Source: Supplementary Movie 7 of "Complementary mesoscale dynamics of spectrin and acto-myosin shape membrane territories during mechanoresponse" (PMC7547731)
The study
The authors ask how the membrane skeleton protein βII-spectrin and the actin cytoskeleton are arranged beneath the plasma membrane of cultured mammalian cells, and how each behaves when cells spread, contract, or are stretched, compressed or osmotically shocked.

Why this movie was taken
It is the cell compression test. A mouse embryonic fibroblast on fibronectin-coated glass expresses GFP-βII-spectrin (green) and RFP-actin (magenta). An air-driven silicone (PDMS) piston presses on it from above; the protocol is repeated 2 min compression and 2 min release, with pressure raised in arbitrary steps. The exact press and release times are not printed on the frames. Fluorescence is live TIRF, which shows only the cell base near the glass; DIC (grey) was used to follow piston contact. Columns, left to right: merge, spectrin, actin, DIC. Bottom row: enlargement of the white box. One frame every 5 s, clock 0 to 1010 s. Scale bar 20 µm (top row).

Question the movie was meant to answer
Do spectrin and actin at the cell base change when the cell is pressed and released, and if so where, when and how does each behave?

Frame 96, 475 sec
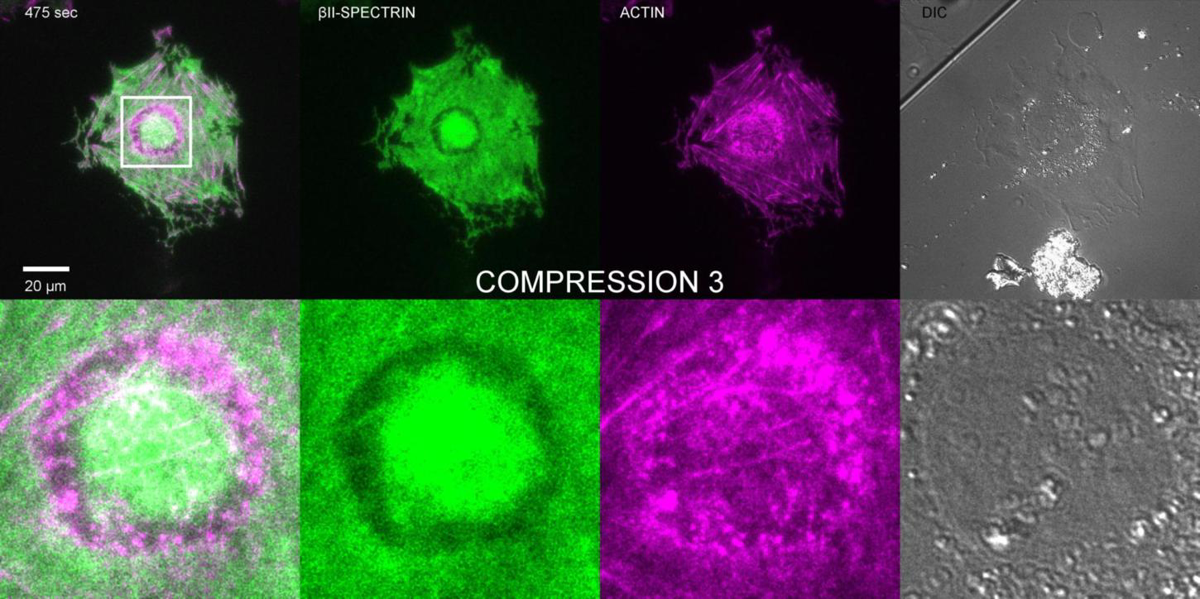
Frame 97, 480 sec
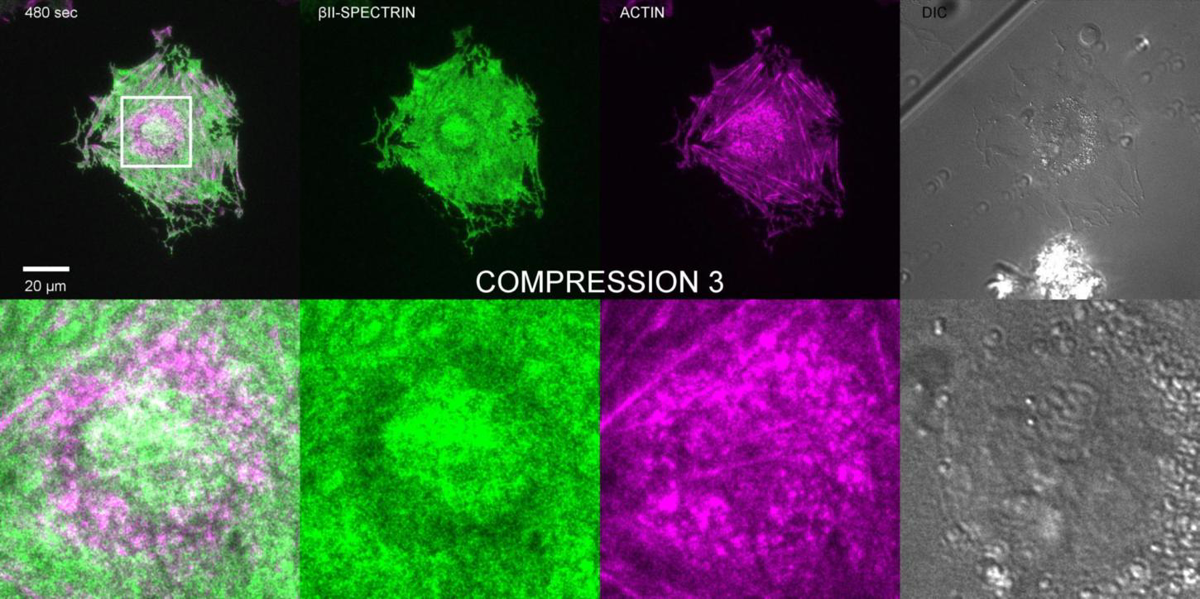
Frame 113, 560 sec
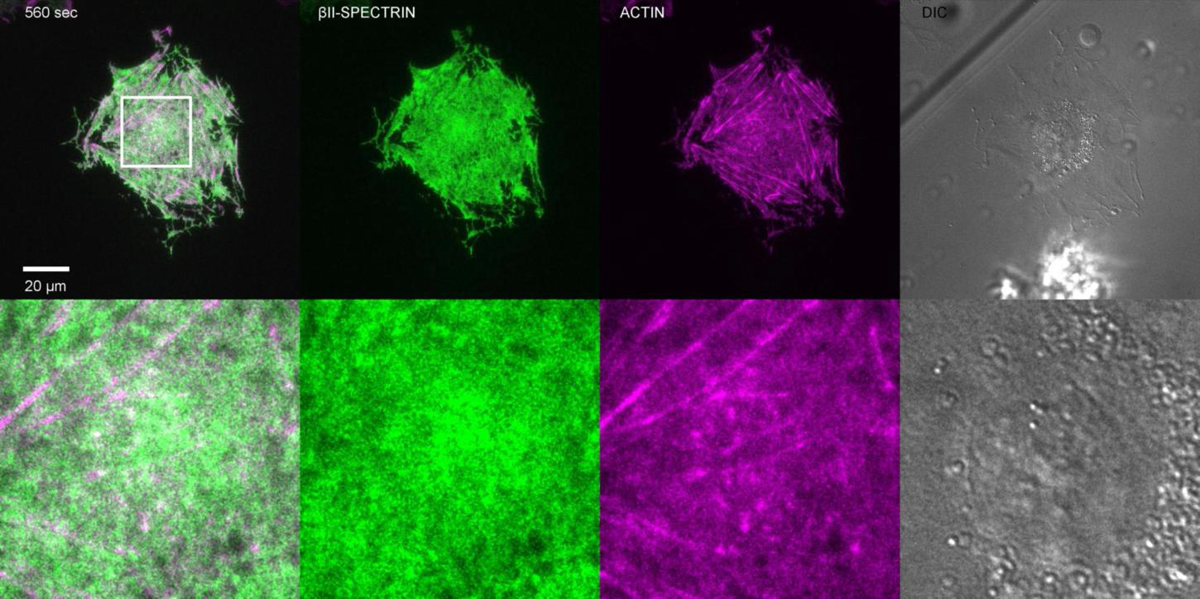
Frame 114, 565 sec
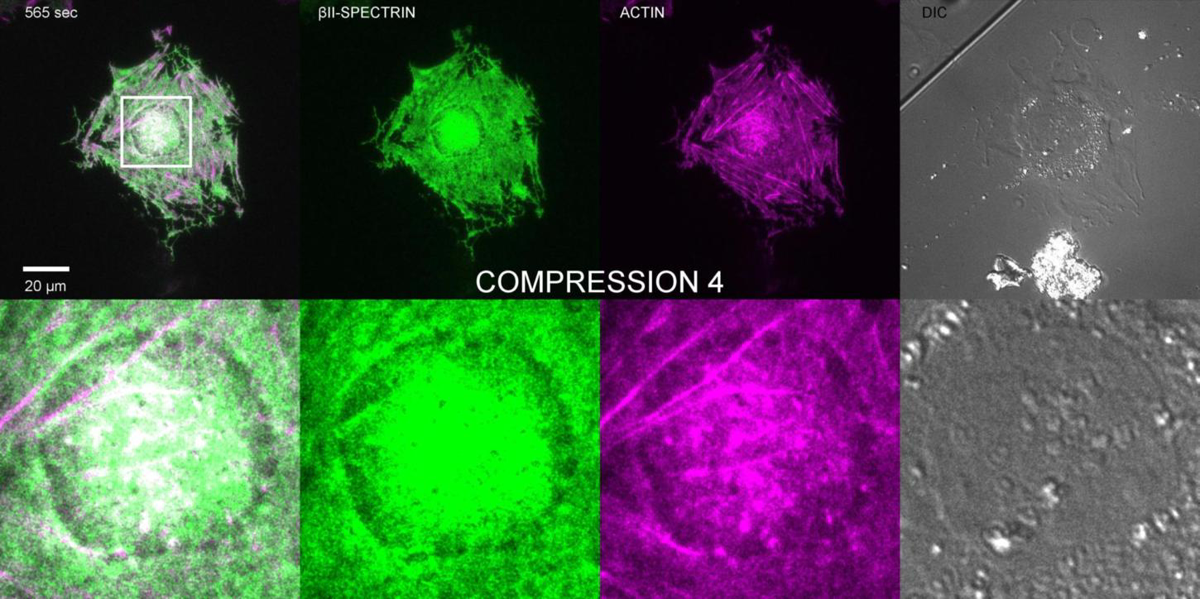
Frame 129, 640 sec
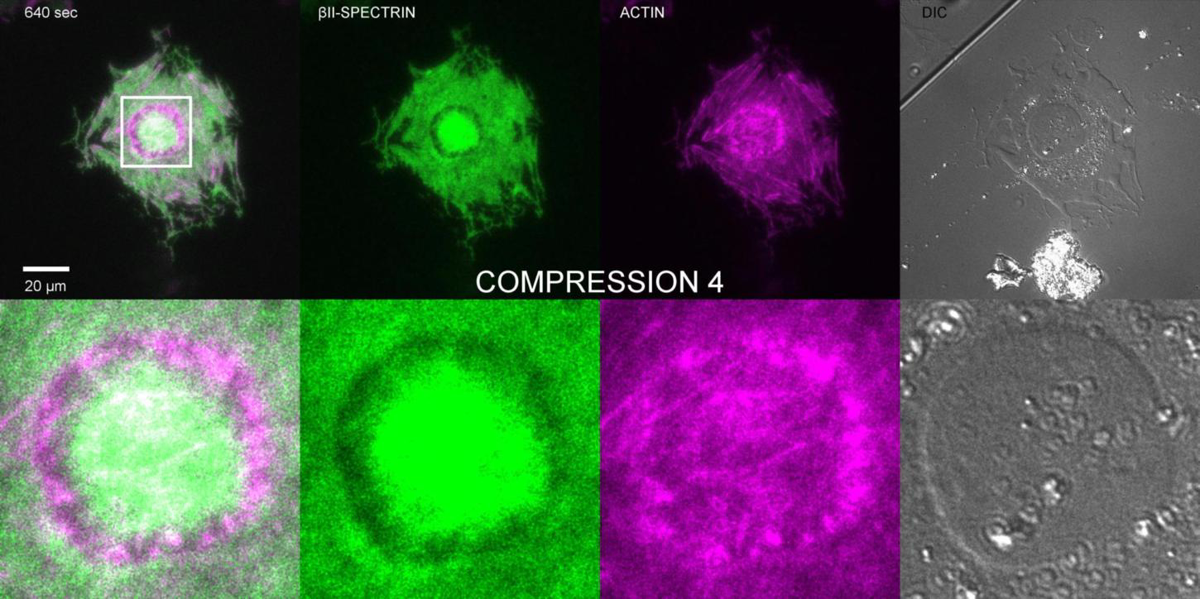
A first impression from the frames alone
The two networks sort into complementary zones: spectrin centre and spectrin-poor, actin-filled ring. Seen: spectrin thins in a ring around a bright nuclear disc while actin clumps fill that ring (430-460, 605-630, 775-800, 950-960 s). The pattern recurs at every press from the third and clears after each release. Spectrin falling while actin rises in the same place cannot come from membrane height alone. Inference: the strained nuclear edge loses or unlinks spectrin, and a fast actin response takes over that patch of membrane. This would be a reversible division of labour between an elastic mesh and a dynamic one.

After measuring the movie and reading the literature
Pressed nuclei clear spectrin, then actin fills in
When one fibroblast was squashed, a narrow ring at the cell base under the edge of its nucleus lost spectrin in four of six presses, and actin then grew into that ring until the press ended, as the source paper already reports.

The tests that would settle cause, a membrane-normalised ratio and bleaching of rim spectrin, cannot be run on this movie. What can be checked is the pattern, in one cell.

The first reader saw spectrin sort into a disc under the nucleus and actin into a spectrin-poor ring. That pattern is real in 4 of 6 presses. With the rim traced separately for each press, spectrin ended low and actin high in all 12 sectors of presses 3-6 (48 of 48; the spectrin half is partly built in, because the rim is defined by its minimum). Presses 1-2 show no depletion and each release clears it. The disc is clipped in the display; the ring is not.

The order is informative. Spectrin half-falls before actin half-rises in the rim in 46 of 48 sectors. At press 6 both first drop together, then actin climbs from 122 to 221 while spectrin stays at 86-90. So actin is unlikely to be what pushes spectrin out. The joint first drop is clear only in presses 5-6; in presses 3-4 actin hardly dips. On release most spectrin returns within two frames, while actin takes 20-25 s to fade.

Two of the reader's claims need trimming. Membrane height cannot explain actin doubling without spectrin, but it may contribute to the first joint drop. One stress fibre keeps its brightness across the rim while the rim around it dims, and the authors' membrane marker looks continuous; both are single examples. And the complementarity is radial and temporal: inside the band, pixels correlate positively. Unlinking of spectrin is untested; a displaced elastic mesh fits the fast return equally well (inference).

The source paper reports the core. Its text describes a spectrin- and actin-depleted rim, delayed actin with inward flow, and immediate spectrin recoil. Fig. 7f plots it, Fig. 9 draws it, the legend gives 13 cells, and the same group restated it in 2024.

What is left is small. Actin first brightens about 1.3 µm outside the rim in 45 of 48 sectors, where spectrin is not depleted in 40 of 48. This questions whether spectrin loss is the local trigger, but pressing brightens both channels there, and it is one cell. Visible presses last about 80 s on the clock against 2 min stated, so absolute times may be off. No other movie opened contains compression.

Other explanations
1. The rim membrane lifts out of the TIRF field. About 15% as main cause; a part in the first joint drop of presses 5-6 remains quite possible. For: both proteins fall by similar fractions at once at press 6 (actin to 0.76, spectrin to 0.72); pixel correlation is positive. Against: the crossing fibre stays at 0.95 of its peak while surrounding rim actin falls to 0.65, though an attached fibre could hold its own membrane down; actin later doubles while spectrin stays low in 12 of 12 sectors; membrane marker continuous.

2. Actin growth evicts spectrin. About 5%. Against: spectrin half-falls first in 46 of 48. For: in press 3, rim actin was already rising while spectrin was still falling in part of the rim (one sector reversed).

3. Strain-triggered unlinking of spectrin (the reader's inference). Cannot be told from displacement here. Fast recovery favours a still-connected mesh (inference).

4. Display clipping or focus artefact. Below 3%. Ring unclipped, present in sharp frames, recurs in 4 presses.

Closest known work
PMC7547731 (passages opened; the source): same cell, same finding, same reading. It plots one kymograph line; I used the whole rim in 12 sectors and 4 presses. Left as new: only the measured place where actin first brightens, about 1.3 µm outside the rim.

PMC11231315 (passages opened; same group, 2024): restates branched actin polymerising after spectrin displacement by compression; otherwise about spectrin mesh topology.

PMC12699370 (passages opened; 2025): βII-spectrin is excluded from highly curved membrane. A possible reason for loss at a bent rim; no nuclear compression.

PMC12868199 (abstract only): perinuclear actin rim after external force, through calcium and INF2; spectrin not mentioned in the abstract opening.

PMC8185649 (abstract only): WAVE complex at saddle-curved membrane; suggestive only.

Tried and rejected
- Pixel anticorrelation of spectrin and actin in the ring: not found; it is positive.
- Joint initial loss of both proteins as a rule for all presses: not supported in presses 3-4; narrowed to presses 5-6.
- Actin eviction of spectrin: against the timing in 46 of 48.
- Membrane height alone: against the late phase and one crossing fibre; kept as a possible part of onset.
- Inner-side actin timing: inconclusive (26 of 48).
- Saturation, duplicates, defocus as source of the ring: rejected.
- Other movies as replicates: none has compression; no measurements made in them.
- Searches for an independent report of spectrin clearance under a compressed nucleus found only the source group.

